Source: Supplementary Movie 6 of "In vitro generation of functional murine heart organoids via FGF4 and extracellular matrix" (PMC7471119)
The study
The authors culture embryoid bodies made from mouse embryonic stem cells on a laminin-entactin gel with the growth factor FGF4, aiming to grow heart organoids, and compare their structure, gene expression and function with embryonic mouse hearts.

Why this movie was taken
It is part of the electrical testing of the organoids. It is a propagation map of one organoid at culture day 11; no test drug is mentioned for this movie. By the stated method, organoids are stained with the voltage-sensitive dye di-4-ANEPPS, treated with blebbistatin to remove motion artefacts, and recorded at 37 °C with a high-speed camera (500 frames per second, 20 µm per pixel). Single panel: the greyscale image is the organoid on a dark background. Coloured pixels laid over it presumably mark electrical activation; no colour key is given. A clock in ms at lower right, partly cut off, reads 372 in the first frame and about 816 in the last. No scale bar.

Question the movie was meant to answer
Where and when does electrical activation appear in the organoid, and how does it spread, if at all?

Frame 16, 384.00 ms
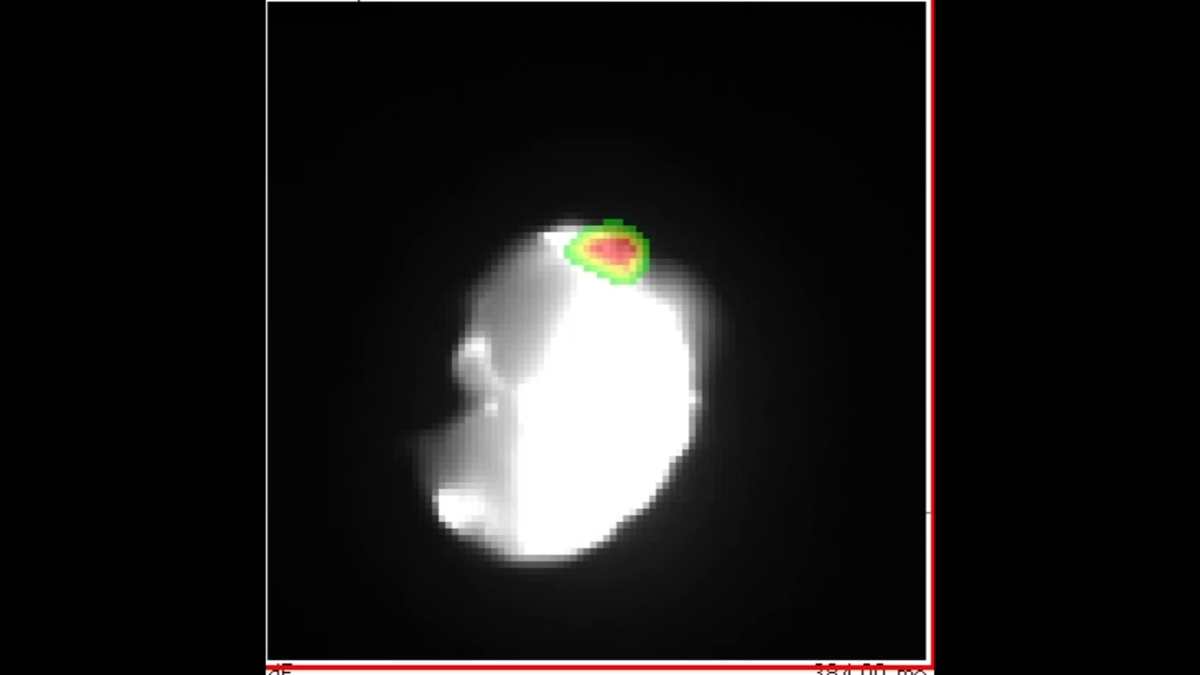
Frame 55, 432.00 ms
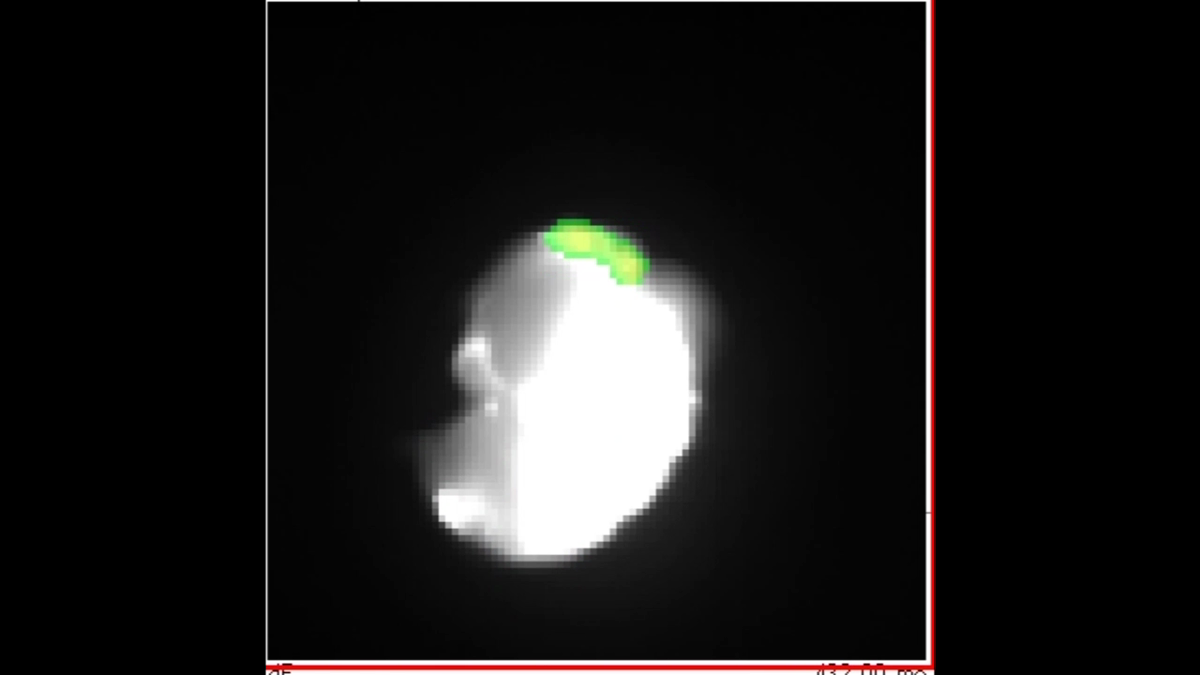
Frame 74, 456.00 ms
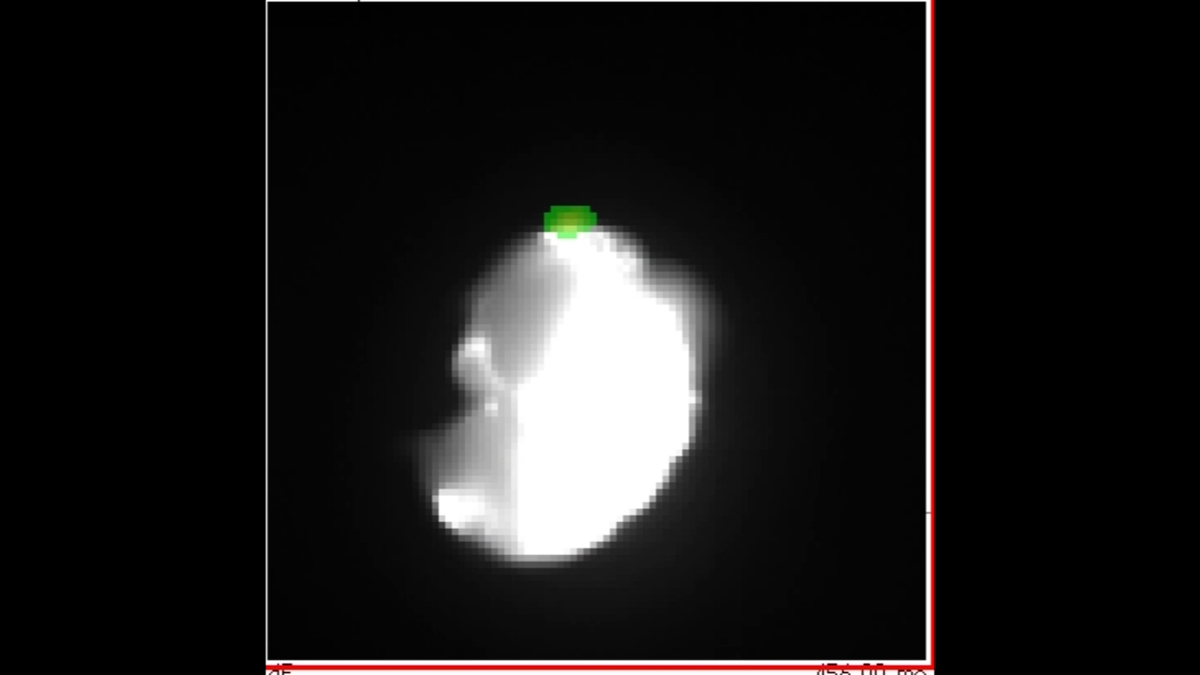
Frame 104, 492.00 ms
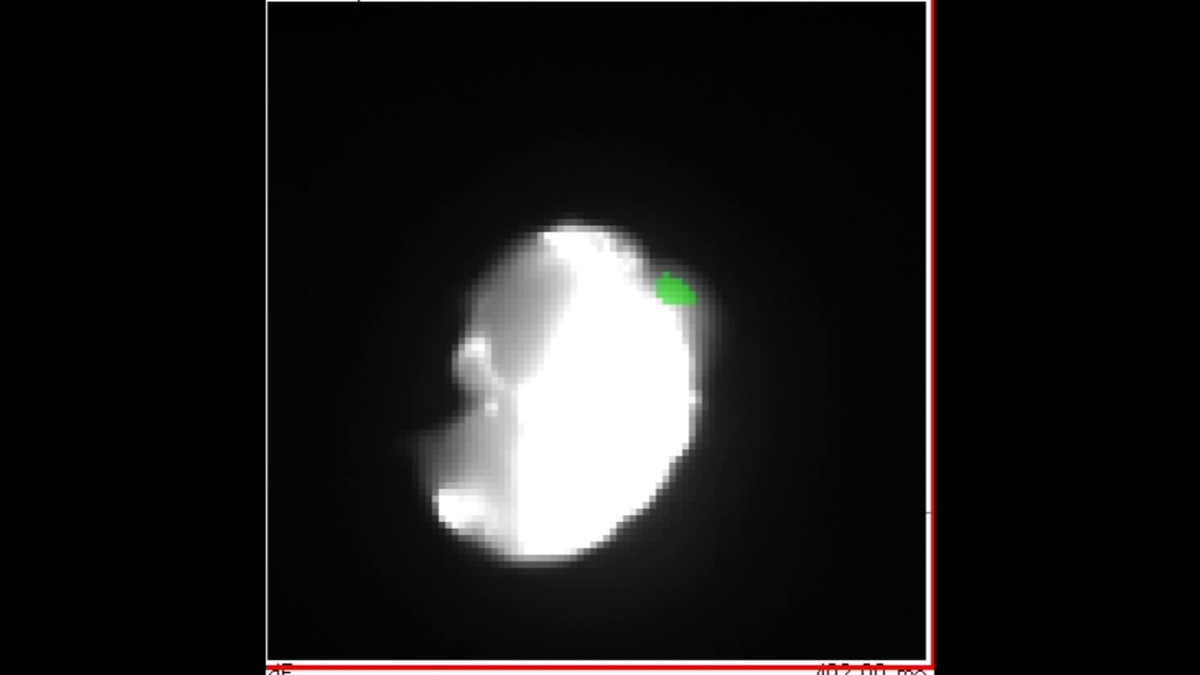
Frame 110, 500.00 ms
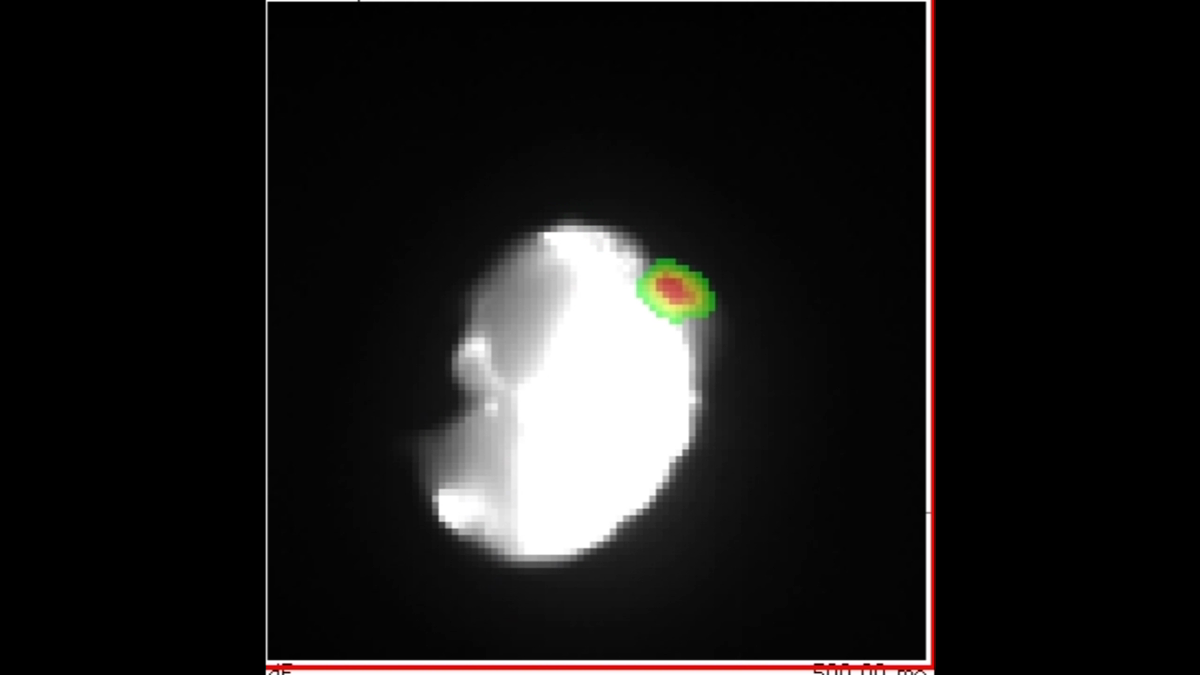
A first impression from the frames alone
Three separated activations fire one after another, as if one very slow hidden process ran along the flank. Seen: cap (about 375 ms), shoulder (about 490 ms) and main-mass spot (about 600 ms) fire in spatial order, each starting after the previous site has faded. From my measured spacings, 210 µm in 115 ms and 270 µm in 110 ms give about 1.8 and 2.5 mm/s. The third front also first creeps at about 2 mm/s. Inference: one slow process may run through deep or poorly reporting tissue and surface at three excitable groups. Step delays at weakly coupled borders or independent pacemakers fit equally well. About 2 mm/s seems too slow for smooth conduction in cardiac muscle and much faster than a calcium wave within a cell, so a stepwise relay or mechanical triggering deserves a test. The agreement of speeds may be chance with only two gaps and one beat.

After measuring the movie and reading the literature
Heart organoid regions fire in delayed steps
Three parts of one mouse heart organoid fire in the same order on the two beats shown, and because the first two almost touch yet fire about 110 ms apart, a steady slow wave through hidden tissue is unlikely.

A mouse heart organoid stained with a voltage dye lights up at three places along one flank. The first reader asked whether one very slow hidden process joins them. This rests on one organoid, one filmed beat and the second beat plotted in the paper. No pacing, block or cutting was done, so no cause can be tested here.

The sequence is real. The cap starts at about 374 ms, the shoulder at about 494 ms and a spot in the main mass at about 600 ms. Origins lie about 220 and 270 µm apart, which gives the quoted 2 mm/s.

The slow wave fails mainly at the first gap. The bright cores of cap and shoulder come within 45 µm, yet facing pixels fire 111 ms apart, while most of each core fires within 12 ms. Weaker signal overlaps in 13 pixels, and all 13 light twice, 95-118 ms apart. Scattered light may explain that overlap, but not the delay between the cores. The 1.8 mm/s for this gap came from measuring between origins; between cores it is 0.4 mm/s.

The second gap does not speak against slow travel: 144 µm in 87 ms is 1.7 mm/s. The third front also starts slowly, but it stalls near its origin until about 640 ms and then runs at about 10 mm/s.

Fig. 10a shows the same order on two of two beats. Read by eye, to about 10 ms, the cap-to-shoulder delay goes from about 116 to 100-103 ms, and cap to main mass from about 297 to 230 ms. Cycle lengths are about 1387, 1375 and 1320 ms. The shorter main-mass cycle counts against a fixed relay and for independent pacemakers; the kept order and similar rates favour coupling. The main-mass trace lies inside the mass, so where its delay shortens is unknown.

Such waits are known. A fibroblast spheroid between muscle spheroids imposes a step of about 102 ms (PMC5929561). The atrium-node boundary imposes 20-89 ms, varying by beat (PMC10154624). Mouse stem-cell heart muscle strands conduct at 5.5 cm/s (PMC4585316).

The paper maps and plots the sequence and reports a "substantial conduction delay". Its review reply says no AV-node-like delay was detected. The delay between the two atrium-like areas is not discussed in the passages read.

Verdict: observation confirmed and already plotted; slow hidden wave not supported. A relay with a wait at the first border is most likely (about 60%), independent pacemakers next (about 25%). Long recordings with pacing of the cap would decide.

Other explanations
(b) INDEPENDENT PACEMAKERS of similar rate (about 25%). For: the main-mass cycle looks about 65 ms (5%) shorter than the cap's, and the first reader named different cycle lengths as a refutation of a linked process. Against: cap and shoulder cycles agree within reading error, and the order is kept on both beats. Two beats cannot decide.
(a) ONE SLOW HIDDEN WAVE at about 2 mm/s (about 7%). For: origin-to-origin speeds of 1.8 and 2.5 mm/s; gap 2 edge to edge at 1.7 mm/s; the slow start of the third front. Against: gap 1 core to core is 0.4 mm/s, about four times slower than gap 2 and far slower than spread within either region. The third front stalls, then runs at about 10 mm/s. A long curved path in depth could still rescue it.
(c) MECHANICAL TRIGGERING (about 4%). For: blebbistatin was washed out before recording. Against: blebbistatin was used; no motion is visible.
(d) DISPLAY ARTEFACT or light scatter (about 4%). For: shared pixels are mostly weak in at least one event, so scatter may widen the footprints. Against: the red cores remain separate, 45 µm apart and 111 ms apart, and Fig. 10a shows separate action potentials at the movie's clock times (cap peak about 395, shoulder about 511 ms).

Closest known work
PMC5929561 (passages opened), the nearest: fused, paced cardiac spheroids; a fibroblast spheroid between muscle spheroids gives discontinuous conduction with a step delay of 102 ± 27 ms versus 6 ms through muscle, with two depolarisations at the bridge. Same: step of about 100 ms. Differs: built tissue with known fibroblasts.
PMC10154624 (passages opened): rabbit AV node, di-4-ANEPPS; step delay of 20-89 ms at the atrium-node boundary that changes by beat. Differs: adult heart, rapid pacing.
PMC4585316 (passages opened): mouse ES-derived cardiomyocyte strands conduct at 5.5 cm/s, about 25 times faster than 2 mm/s.
PMC7471119 (source, passages opened): plots the same event.
Left as new: only that two nearly touching areas, both called atrium-like, fire about 110 ms apart in one organoid, plotted but not discussed.

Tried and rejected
Search for overlay between the events: none, though a thresholded display cannot show a weak path.
My first claim of a wait at every border was narrowed: only gap 1 shows it. My first claim that the second gap itself shortens was dropped, because the figure's main-mass trace is not at the first spot.
Shared pixels as proof of contact: weakened by the level test, since none is shared at the red level.
Lag tests in Movies 5 and 1 gave no comparable sequence; the Movie 1 plot is dominated by its final frame, so only peak times were used.
Fig. 10a was read by eye because the file was not available to scripts. The late hump in its cap trace, about 440 ms after the cap peak, may be scattered light and was not used.
Searches 24-27, 31-33 and 37 found no report of such a slow wave in an organoid.

